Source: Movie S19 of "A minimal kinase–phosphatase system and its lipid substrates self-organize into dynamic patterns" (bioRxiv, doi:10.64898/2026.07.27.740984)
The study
The authors put purified MavQ (a phosphatidylinositol, PI, 3-kinase) and SidP (a PI 3-phosphatase) on artificial membranes and film how the proteins and lipids distribute over time. There are no cells.

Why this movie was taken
It is a control in a set following different fluorescent lipids under MavQ. The labelled lipid here, ATTO 647N PE, is not a substrate of either enzyme. The membrane is a flat supported lipid bilayer on glass: 99% DOPC, 1% PI and an extra 0.01% ATTO 647N PE; a companion movie uses 5% PI. The buffer above holds 20 nM MavQ (25% tagged with mEGFP) and 2 µM SidP (unlabelled); ATP was added just before imaging. Left panel: MavQ (orange). Right panel: ATTO 647N PE (blue), same field. Spinning disk confocal, 91 frames, clock 0 to 180 min, so about 2 min per frame. Scale bar 50 µm.

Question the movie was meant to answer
How are MavQ and the non-substrate lipid distributed on the membrane over time, and is there any relation between the two?

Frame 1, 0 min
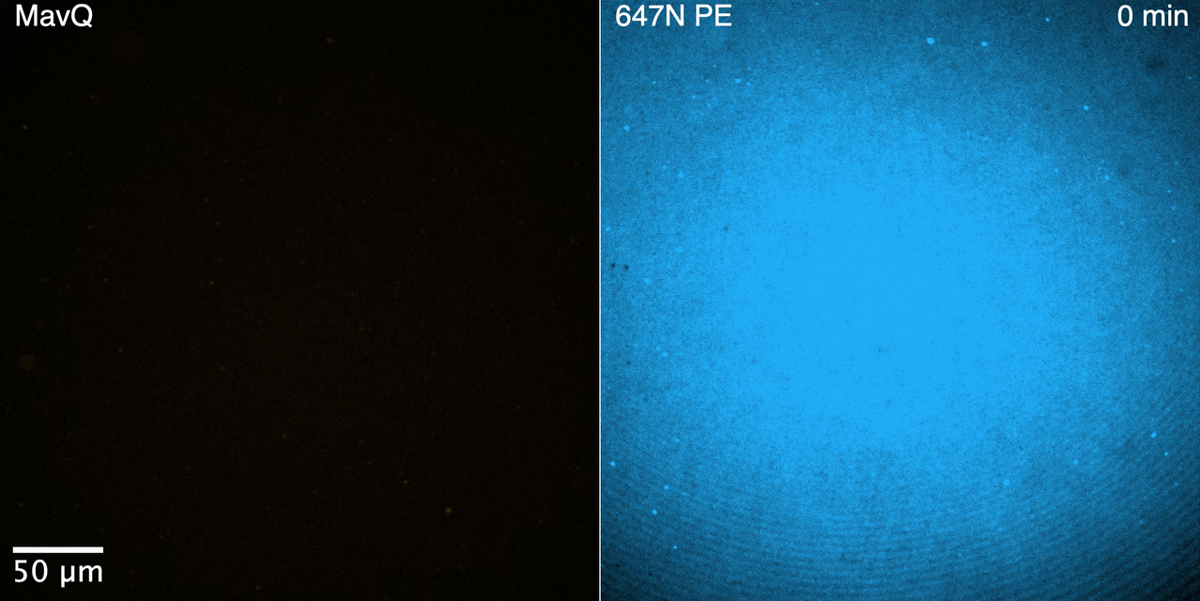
The reconstituted system is a lipid phosphorylation cycle: MavQ uses ATP to convert PI to PI3P in the membrane, and SidP removes the phosphate to regenerate PI. Earlier work on these *Legionella* effectors found that the pair can organise into travelling waves on the host ER, with MavQ recruited by its own product, PI3P. That positive feedback, opposed by SidP, could make MavQ accumulate in some places and detach in others. Here PI is scarce (1%), and SidP outnumbers MavQ a hundredfold in solution. ATTO 647N PE enters neither reaction, so any pattern it develops would have to come from something other than its own conversion, such as crowding or exclusion by bound protein, or membrane disruption.

At the start, MavQ is almost entirely off the membrane: its signal is near background, with only sparse specks, perhaps small aggregates or protein on stuck vesicles. With ATP just added, little PI3P has probably formed yet, though no PI3P probe is present to show it. The PE-labelled bilayer appears continuous, with a few bright dots that are probably adhering vesicles. Its broad central brightness most likely reflects uneven illumination rather than lipid enrichment, and display saturation there could hide small changes in PE.

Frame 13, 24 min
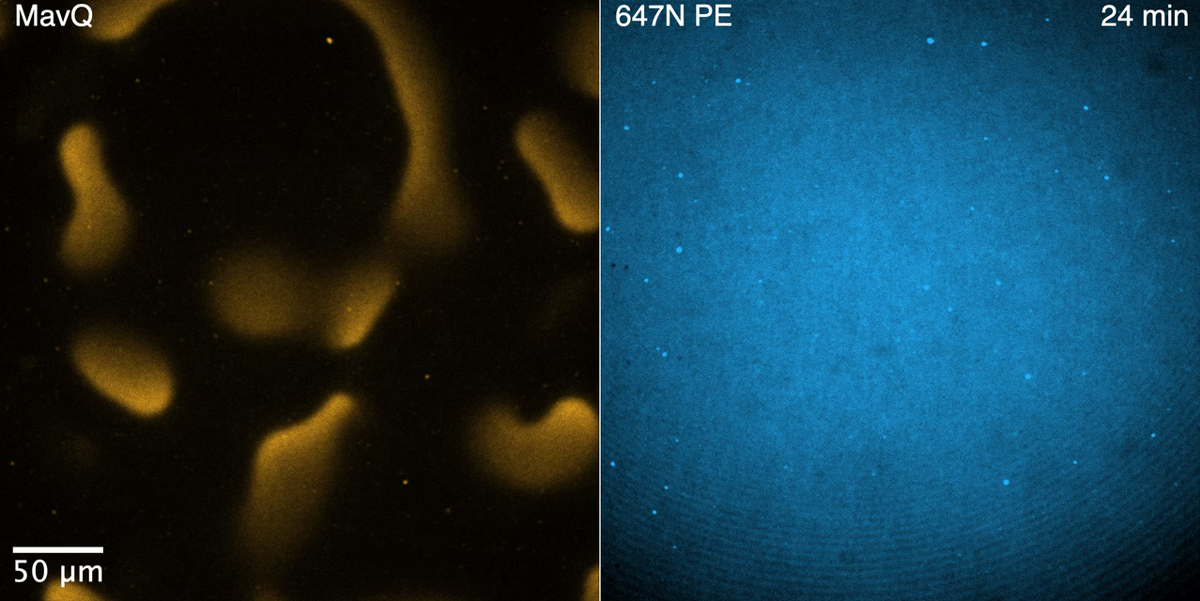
MavQ has left solution for the membrane and organised into moving, self-renewing patches, even with only 1% PI. The first event is fast and thin: faint MavQ rings and discs appear by 4 min, and by 8 min a weak wave has swept the field, its rear crossing at roughly 35–80 µm/min. It leaves isolated spots at 8–10 min that grow into crescents and bands tens of micrometres across. As peak MavQ signal more than triples from 6 to 24 min, travel slows. This fits PI3P-driven recruitment countered by SidP, with denser MavQ perhaps slower to release, though PI3P itself is unseen.

One arch can be followed from 16 to 24 min, its MavQ-free interior widening from roughly 60 to over 150 µm as its rear advances at about 7–8 µm/min. Its diffuse outer side leads and its sharp inner side trails, so MavQ accumulates gradually and detaches abruptly, as MinD does in reconstituted Min waves (PMC3854456).

PE forms no voids and its bright dots stay put, so the bilayer is intact. It is not indifferent to MavQ, however: with the illumination profile removed, PE is about 2–3% dimmer beneath the patches, a faint negative imprint consistent with crowding by bound protein. Its field-wide dimming by 4 min came before strong binding and then stopped, so it probably belongs to the start of imaging.

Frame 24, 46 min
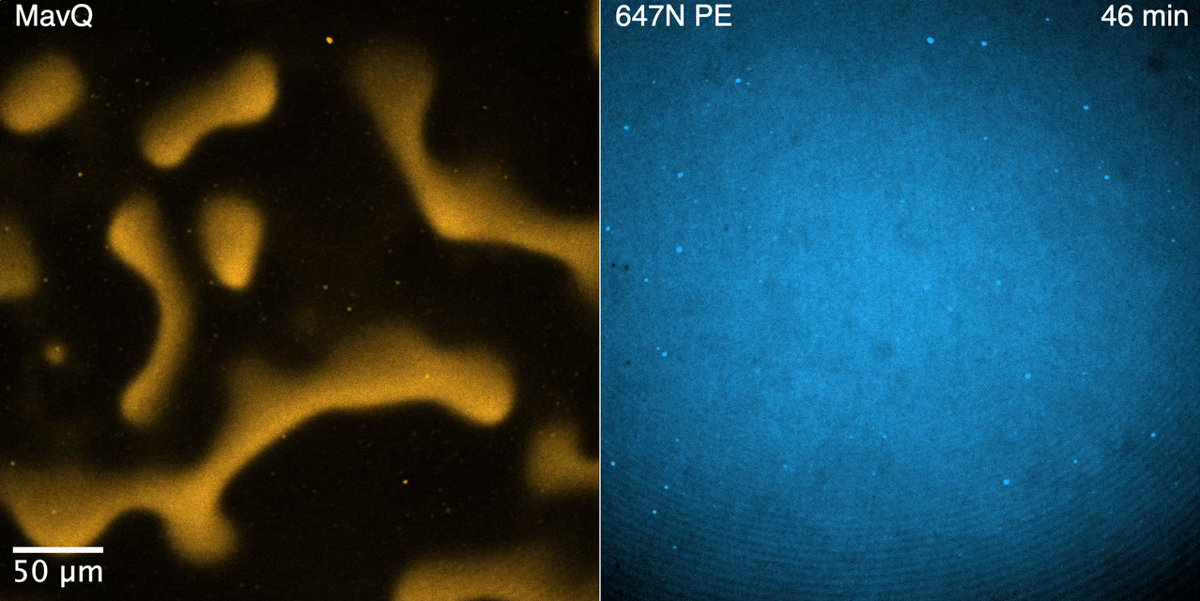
MavQ is now travelling as long waves, and a traceable band confirms the polarity seen at 24 min: binding builds gradually at the diffuse front and ends abruptly at the sharp rear. After entering the field around 28 min, this band's rear edge advances steadily, mostly at 5–6 µm/min. Bright specks stay fixed as it passes over them, so the pattern is probably moving by MavQ binding ahead and detaching behind, not by bilayer flow.

Ahead of it, a faint patch at 38 min is absorbed into the band, and another isolated patch goes from barely visible to strong between 32 and 36 min, as local PI3P feedback would predict. Behind it the membrane stays empty until a new band enters near 46 min, roughly 18 min after the first. That gap suggests a recovery period, perhaps while SidP regenerates PI, but neither is visible.

PE carries a faint negative copy of the wave: it is about 2–4% dimmer beneath the bands than in empty membrane, and this dip moves with MavQ without a lag longer than the 2 min frame interval. MavQ therefore probably displaces a little of this lipid as it binds and lets it return on detaching, by steric crowding or by gradients of bound protein pushing lipid along.

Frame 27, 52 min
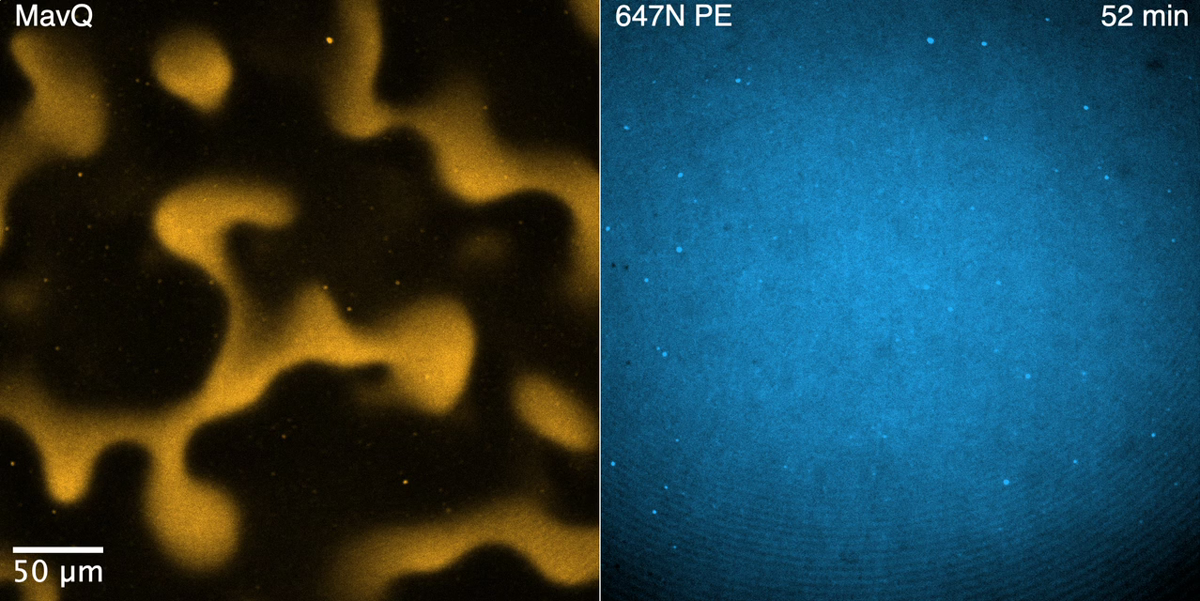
MavQ waves are now joining as well as travelling. The oval patch and the neighbouring crescent touch at about 48 min and form a hook by 50 min, while the crescent's lower end fuses with the long band. The joined waves share one sharp rear around a MavQ-free bay, and MavQ fills the angle between them gradually. They do not extinguish each other within these minutes, perhaps because they meet side-on, where unused PI may remain ahead of both fronts. Straight bands also become scalloped, and the long band's free end swells and bends, so detachment is probably locally uneven.

Faint MavQ patches sit just behind two rears within minutes of their passage. They may be early rebinding or incomplete detachment, so the 18 min gap should not be read as a fixed recovery time.

PE stays about 2% dimmer beneath the merging bands than in the empty bays, so the weak exclusion is rearranged along with MavQ when waves join.

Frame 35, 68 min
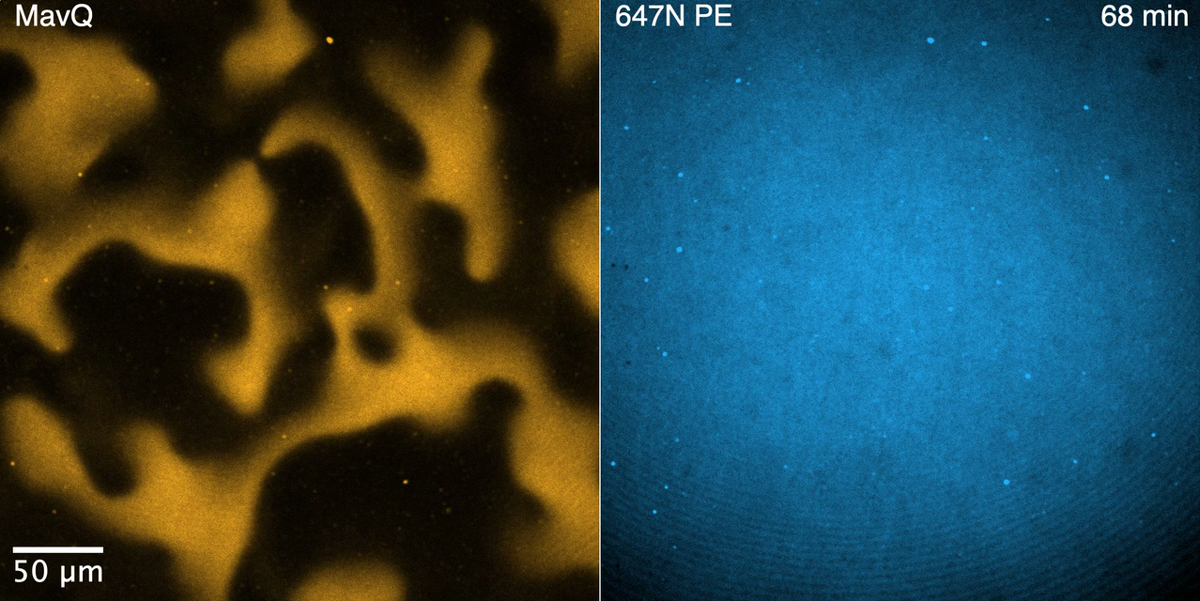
MavQ waves are now breaking and reconnecting, turning separate bands into a network that covers more of the membrane. The central band's end curls into a hook by 54 min around a MavQ-free pocket. That pocket and the bay on the band's other side then thin the neck between them until it severs at about 62 min. Detachment from both sides probably outpaced rebinding there, much as broken fronts in other excitable systems leave free ends. The cut is brief, and MavQ bridges it again by 64 min.

The fragment's diffuse front meets that of the arch below from about 60 min, and they have fused by 64. Since these fronts met roughly head-on, side-on contact cannot be the whole reason waves merge, although MavQ may yet detach from the fused area. By 68 min, MavQ has closed around a pocket about 20 µm wide.

The arch's rear advances at about 5–7 µm/min until roughly 64 min, but its right side has then stopped, while the part nearer the centre still moves. The balance between binding and release is therefore becoming local. MavQ reappears within its bay after roughly 8–10 min, further evidence against a fixed recovery time.

PE follows the new network in faint negative, still about 2% dimmer beneath MavQ.

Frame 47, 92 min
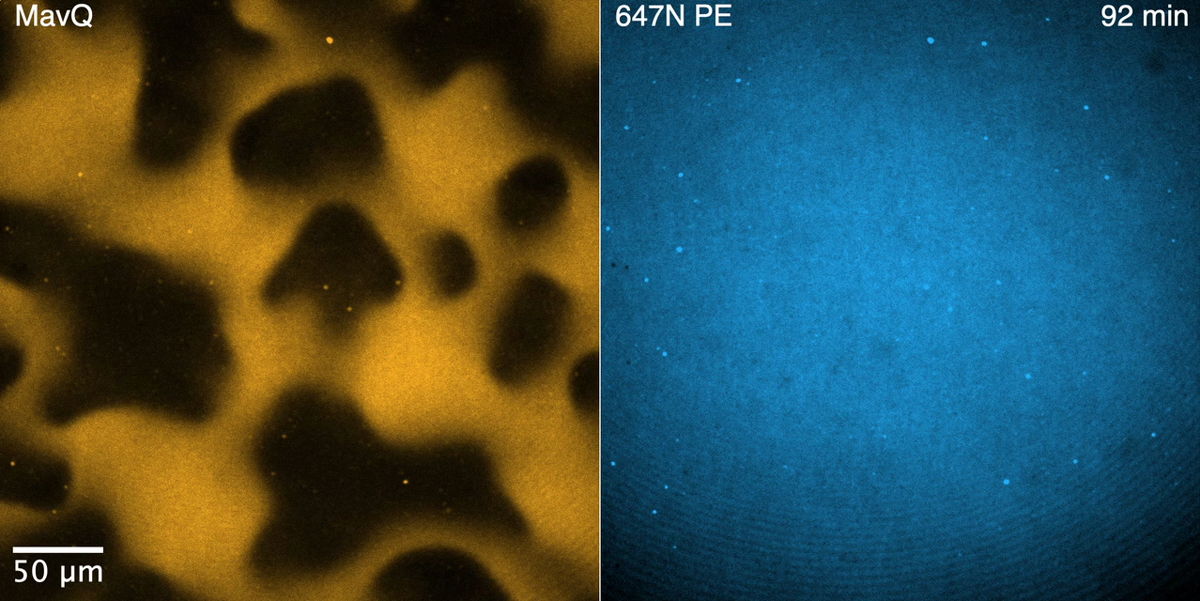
MavQ now holds about half of the membrane at once, joining its waves into a connected sheet perforated by MavQ-free holes. Binding overtook detachment in places: the 20 µm pocket refilled by 70–72 min, and another pocket isolated at 80 min had closed by 88. Other holes travel, like the central one whose sharp edge advances roughly 4–8 µm/min as MavQ detaches there and gradually rebinds behind.

The stall that began at one side of the arch's rear has spread. Much of that edge stays put from about 72 min, with the membrane above occupied by MavQ for some 20 min and the bay's centre empty throughout. Kinase-driven recruitment and SidP-driven release may nearly balance at this boundary, perhaps because PI and PI3P levels have shifted. The small patch within the bay shrinks away by 88 min, so local binding does not always ignite a wave; a new band is entering from below by then, with a MavQ-free hole behind it by 90.

PE remains 1–3% dimmer beneath the MavQ sheet than in the holes, and its changes still mirror MavQ's. Holes in the MavQ layer are therefore not holes in the bilayer: PE is slightly fuller there.

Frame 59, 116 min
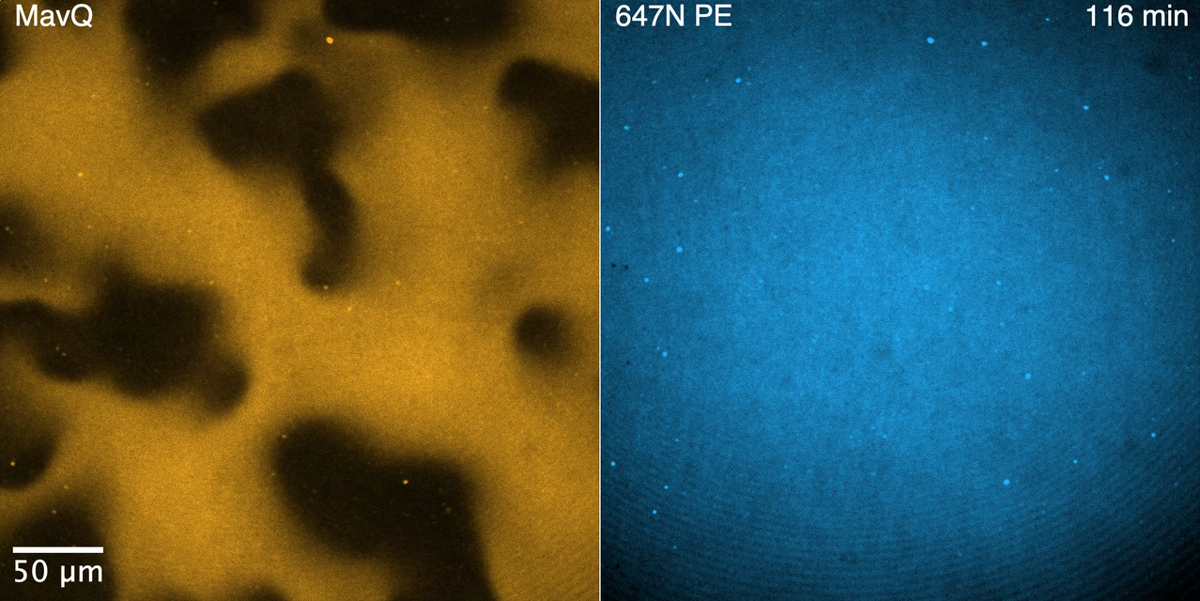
MavQ binding is gaining further ground: the sheet covers about 70% of the membrane by 116 min, its surviving holes fewer and several with softer edges. Turnover continues, however, and MavQ-free bays are still crossed by waves. In the bay below the long-stalled boundary, a thin MavQ band sweeps in from below and is gone by about 102 min; as it detaches, the holes on either side of it fuse, and the merged hole's upper edge then barely moves from 104 to 116 min.

A separate bay at the left shrinks from its margins while a narrow MavQ band crosses it, followed by a new MavQ-free hole. That hole's sharp edge slows from about 4 µm/min at 108–112 min to about 2 by 116 as it enters the sheet. The central hole's edge slows too, from roughly 7–8 to 2–3 µm/min after 100 min; MavQ almost pinches off its lower lobe at 112–114 min, but the two are joined again by 116.

SidP-driven release may be losing ground to recruitment. ATP loss alone would be expected to favour detachment, so it fits poorly, but neither lipid pools nor enzyme activities are measured.

PE keeps its weak negative relation to MavQ, slightly dimmer beneath refilled membrane and brighter where MavQ has newly left.

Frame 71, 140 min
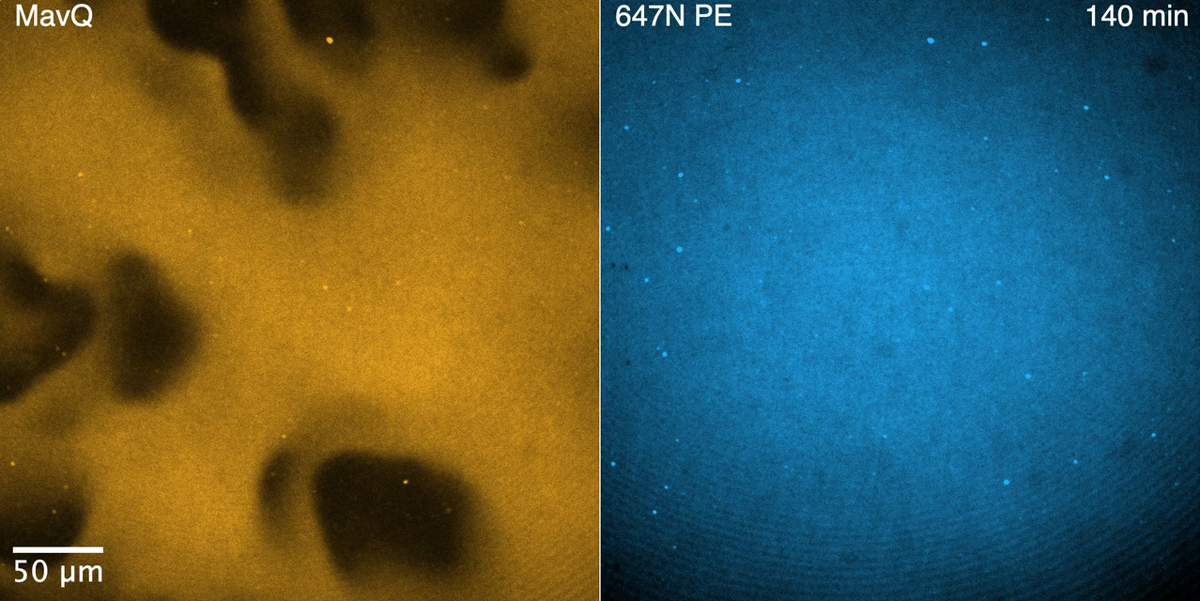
MavQ keeps gaining membrane, and what remains of the wave is detachment pulses running into a MavQ-rich sheet and dying there. By 140 min the centre and right are almost continuously covered, after the small right-hand holes refill without lasting replacements.

At the left edge, MavQ-free holes enter repeatedly, with new ones visible at about 124 and 136 min. Each advances behind a sharp leading edge while MavQ rebinds behind it. The first of these covers about 8 µm/min from 128 to 136 min, then only about 2 µm/min as its edge softens, near where its predecessor faded. A hole entering from below by 132 min likewise starts fast, then slows. My suggestion that release is losing ground therefore needs refining: detachment can still spread quickly, but fails to cross the sheet. SidP-driven PI3P loss may be outpaced there by MavQ's resynthesis, though neither is measured.

PE still responds as holes pass, brightening by a percent or two where MavQ leaves and dimming where it rebinds, so the weak exclusion remains reversible.

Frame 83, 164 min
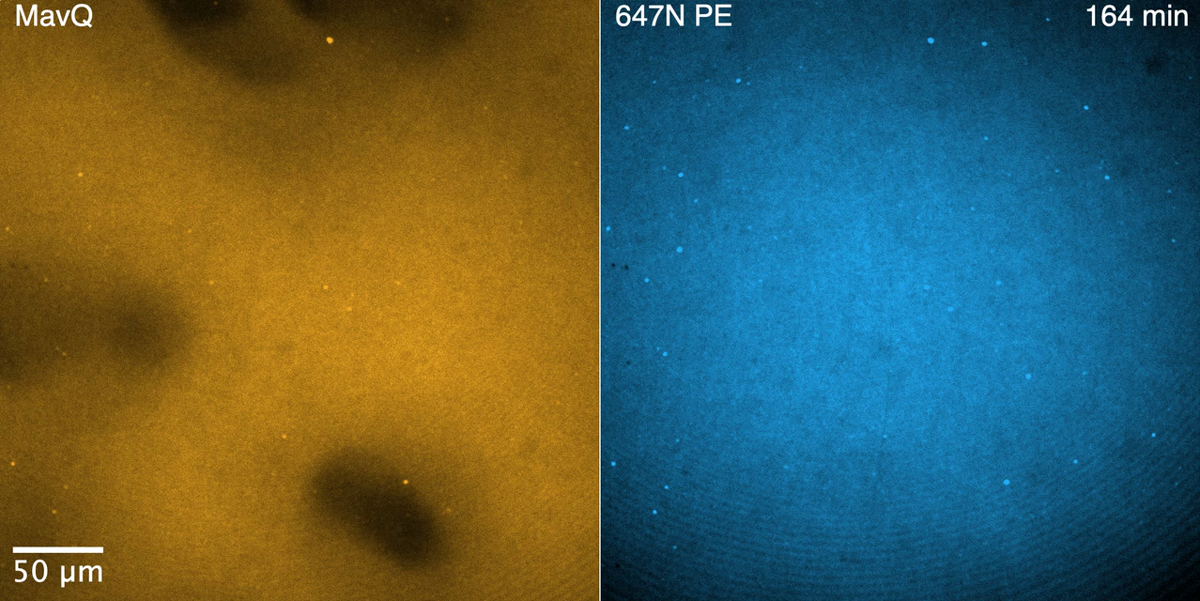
MavQ now holds almost the whole field, and the last detachment pulses are weakening as well as stopping short. At the left edge they had been strikingly regular: successive MavQ-free holes sit about 50 µm into the field at 140 and 152 min, so a pulse arrives roughly every 12 min from outside the view. Each slows from about 7–8 to 3–4 µm/min and dies near 100 µm, where MavQ refills it. This repetition suggests that the membrane beyond that point is resistant to release.

The next pulse, visible at the edge at 160 min, breaks the pattern. By 164 min only shallow, blurred depletion remains there, while fixed specks stay sharp, so defocus is unlikely. A hole entering from below by 148 min likewise shrinks and softens, without a visible successor. The upper margin holds out longest: fresh holes still slide in there up to 164 min, though each fades within tens of micrometres. Release may be becoming incomplete, perhaps through declining SidP activity or MavQ rebinding faster; neither is measured.

PE's negative imprint is harder to see as MavQ contrast fades, but remains measurable at the surviving holes.

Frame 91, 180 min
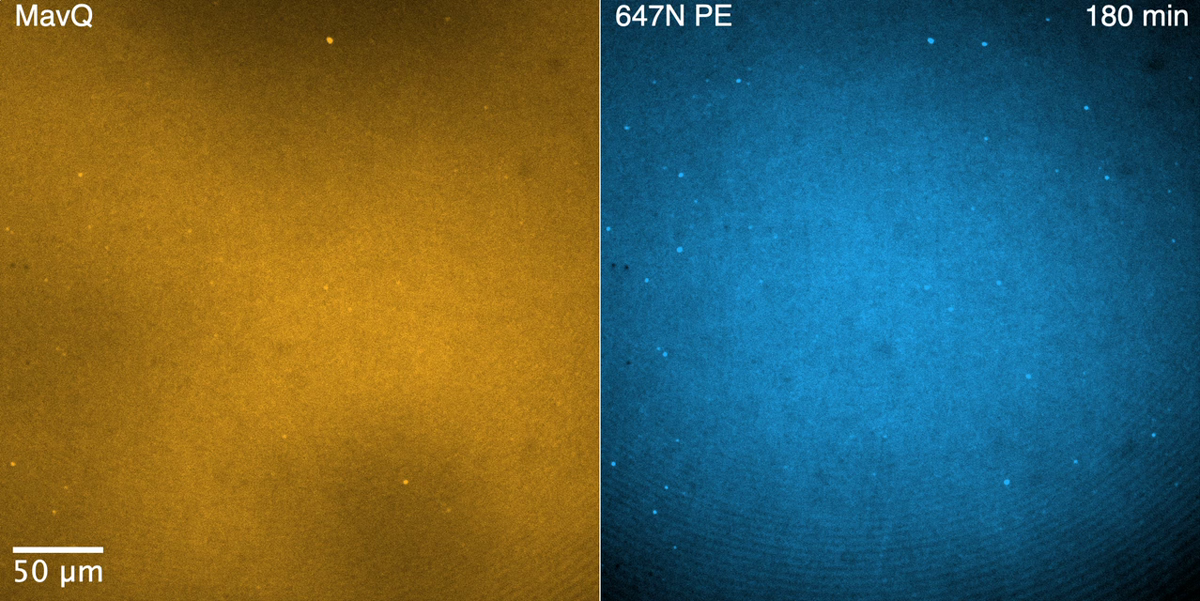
The reaction has settled into a nearly uniform MavQ-bound state, and the wave pattern is gone. The hole near the bottom refills from its upper end by 166 min, shrinks to a small core by 170, and is only a broad shallow shadow by 180. The upper margin is last to yield: one more small hole appears there at about 168 min and spreads sideways by 170, but like its neighbour it narrows and blurs by 174. No further detachment pulse enters.

These last holes blur and become shallower as they shrink, so lateral diffusion of PI3P and bound MavQ probably helps smooth them alongside local rebinding. Recruitment now appears to outweigh release everywhere, perhaps because SidP activity has declined. Simple ATP exhaustion should instead strip MavQ off. A uniform signal cannot show whether MavQ still exchanges or is stuck.

With MavQ contrast nearly gone, no relation to PE can be resolved in these last minutes. While the pattern lasted, PE was weakly excluded wherever MavQ was dense, by about 2–4% beneath the strongest bands, and recovered when MavQ left. A few fixed bright specks are the exception, bright in both signals, and are probably adhering vesicles with extra membrane.

